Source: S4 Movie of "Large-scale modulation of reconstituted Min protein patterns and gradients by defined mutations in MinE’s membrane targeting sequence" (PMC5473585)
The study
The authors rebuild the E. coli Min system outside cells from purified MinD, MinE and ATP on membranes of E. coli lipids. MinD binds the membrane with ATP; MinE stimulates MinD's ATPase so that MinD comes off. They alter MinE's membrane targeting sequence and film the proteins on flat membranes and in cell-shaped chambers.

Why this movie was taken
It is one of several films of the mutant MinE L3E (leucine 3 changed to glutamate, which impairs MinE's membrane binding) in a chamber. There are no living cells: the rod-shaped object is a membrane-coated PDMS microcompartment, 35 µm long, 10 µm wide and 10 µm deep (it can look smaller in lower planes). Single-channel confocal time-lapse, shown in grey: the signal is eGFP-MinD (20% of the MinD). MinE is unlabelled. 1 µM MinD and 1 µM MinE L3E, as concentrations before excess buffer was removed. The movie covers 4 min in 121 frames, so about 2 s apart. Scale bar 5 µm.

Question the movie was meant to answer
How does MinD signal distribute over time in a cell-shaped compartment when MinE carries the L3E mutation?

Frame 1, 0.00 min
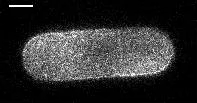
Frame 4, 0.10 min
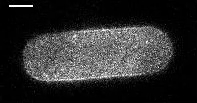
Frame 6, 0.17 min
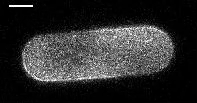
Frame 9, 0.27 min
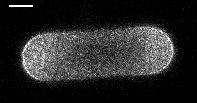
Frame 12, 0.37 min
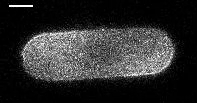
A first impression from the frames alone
Net-handed pair of MinD rotors that may be possible only because the chamber has no membrane lid. Seen: both halves rotate in the same sense. MinD goes from opposite wall halves (0.00) through the middle (0.10), to the other wall halves (0.17), both caps (0.27) and back (0.37). Two MinD zones therefore sit on the rim, and the sense never reverses in about ten turns. Established: two same-signed phase vortices cannot annihilate each other, and on a closed surface vortex charges must sum to zero. Inference: floor plus walls, open to air above, form a bounded sheet, so a net charge of +2 can persist. The open top would then lock in the handedness, and the rotor pair would be protected topologically as well as by MinE-rich refractory rears. In a fully enclosed membrane of the same shape, this state would need compensating vortices on the lid. The weak link is that the floor itself lies out of focus, and the lack of a lid is taken from comparable chambers.

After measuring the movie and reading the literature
Two same-handed MinD rotors; lid argument untested
In this one membrane-coated chamber MinD waves turn clockwise around two nearly fixed pivots in every cycle filmed, which is the one-way rotation the paper already reports, and nothing measured shows that the missing lid makes it possible or locks its direction.

No lidded chamber of this shape was filmed and no handedness statistics exist here, so the claim about the missing lid cannot be tested directly. What can be tested is whether its pieces are needed.

The observation is right, in one chamber. MinD beats at 22.8 s. The phase map has two singular points, one in each half, with the same sign, and the rim winds by -2.00. This holds in 11 of 11 separate cycles; the left pivot creeps about 1 um. The two-zone rim wave runs clockwise for 10.56 cycles with no backward step among 120, and shuffling frames destroys the signal.

The interpretation is not supported. First, two zones chasing each other round the wall require net charge two inside, so the pivots follow from the rim wave. Extending the rim oscillation smoothly inward places two same-signed pivots within 1.25 um of those seen and leaves 6% unexplained. That shows sufficiency only. Second, the S3 chamber, with the same mutant, holds an opposite-signed pair at nearly the same spacing and rhythm in 11 of 11 cycles. So same sign is not necessary for four minutes of persistence, although this is one chamber. Third, a lid would not forbid the state: two rotors spanning floor to lid have opposite charges at their upper ends while turning the same way seen from above. An open edge also lets vortices leave.

Single Min rotations are common in fully enclosed chambers (PMC5217063), and floor and lid patterns synchronise at 10 um height (PMC8175580). Neither tests a same-handed pair. Fig 4 does draw these chambers without a lid, so that premise of the reader stands.

Some results limit my own reading. The rim wave is about 36 um long and moves at 1.6 um/s, against roughly 17 um and 0.6 um/s for L3E on flat membrane in Fig 1. A simple wavelength rule therefore does not explain two zones. Interior signal could be partly blur, although 13 fixed puncta suggest membrane near focus. MinE is unlabelled. What sets spacing and handedness is unknown.

The source paper already reports this as unidirectional rotation round the periphery and draws two same-sense arrows, also for two other mutants. It pools the rotations because they were sometimes hard to tell apart. What remains is modest: rim winding separates this chamber from S3 in 22 of 22 cycles. Whether it would resolve ambiguous chambers is untested.

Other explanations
1. Open top permits and locks the handed pair (the finding). About 5%. For: Fig 4 draws the chamber with membrane on floor and walls and no lid; a sibling setup is covered by air (PMC6158289); a bounded sheet may carry net charge. Against: enclosure does not forbid the state; an open edge is no lock; S3 persists without net charge. No direct test.
2. Wall wave only, with the interior being blur or bulk rather than floor rotors. About 25%, a question of where interior signal comes from that overlaps with the best explanation. For: the rim extension fits, without needing damping. Against: centre in phase with walls (0 and -12 degrees), whereas depleted bulk should be in antiphase (inference); 13 static interior puncta against 0 negative-control spots suggest membrane near focus. A z-stack is needed.
3. Pivots held apart by MinE-rich rears. Cannot tell: MinE is unlabelled.
4. Noise, drift or splicing. Under 1%.

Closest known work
Nearest: PMC5473585 (source, opened in passages), same movie, reports and draws the one-way rotation. Left as new: only the winding count (-2 here, 0 in S3) and pivot positions.
PMC5217063 (opened in passages): fully enclosed bilayer-coated chambers; rotation about a fixed point occupies a large part of the phase diagram, and multiple rotational centres are discussed for very large areas. Same: confined Min rotors, with a lid. Differs: unmutated-style system, and no same-handed pair in the passages read.
PMC8175580 (opened in passages): membrane on top and bottom, synchronised at 10 um height, spiral defects. Differs: laterally wide, no pair.
PMC9177070 (opened in passages): travelling waves in closed spherical artificial cells; no pair.
PMC6158289 (opened in passages): air-covered rod chambers, pole-to-pole oscillation.
PMC4215534 and PMC4923923: search hits only, not opened.

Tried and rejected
Compensating third vortex: none in the imaged plane. Reversal of sense: none. Shuffled frames: signal lost. One-zone rim wave: weak, no sustained sense. Depleted bulk as the interior signal: unlikely, centre in phase with walls. Same sign as necessary for persistence: rejected by one chamber (S3). Damped extension of the rim (4 or 2 um) fits worse (11.5% and 27% unexplained). Spacing set by flat-membrane wavelength: dropped, rim wavelength and speed are about twice or more the Fig 1 values. Perfectly fixed pivots: narrowed, the left one creeps about 1 um. Lidded chamber and handedness statistics: not available.

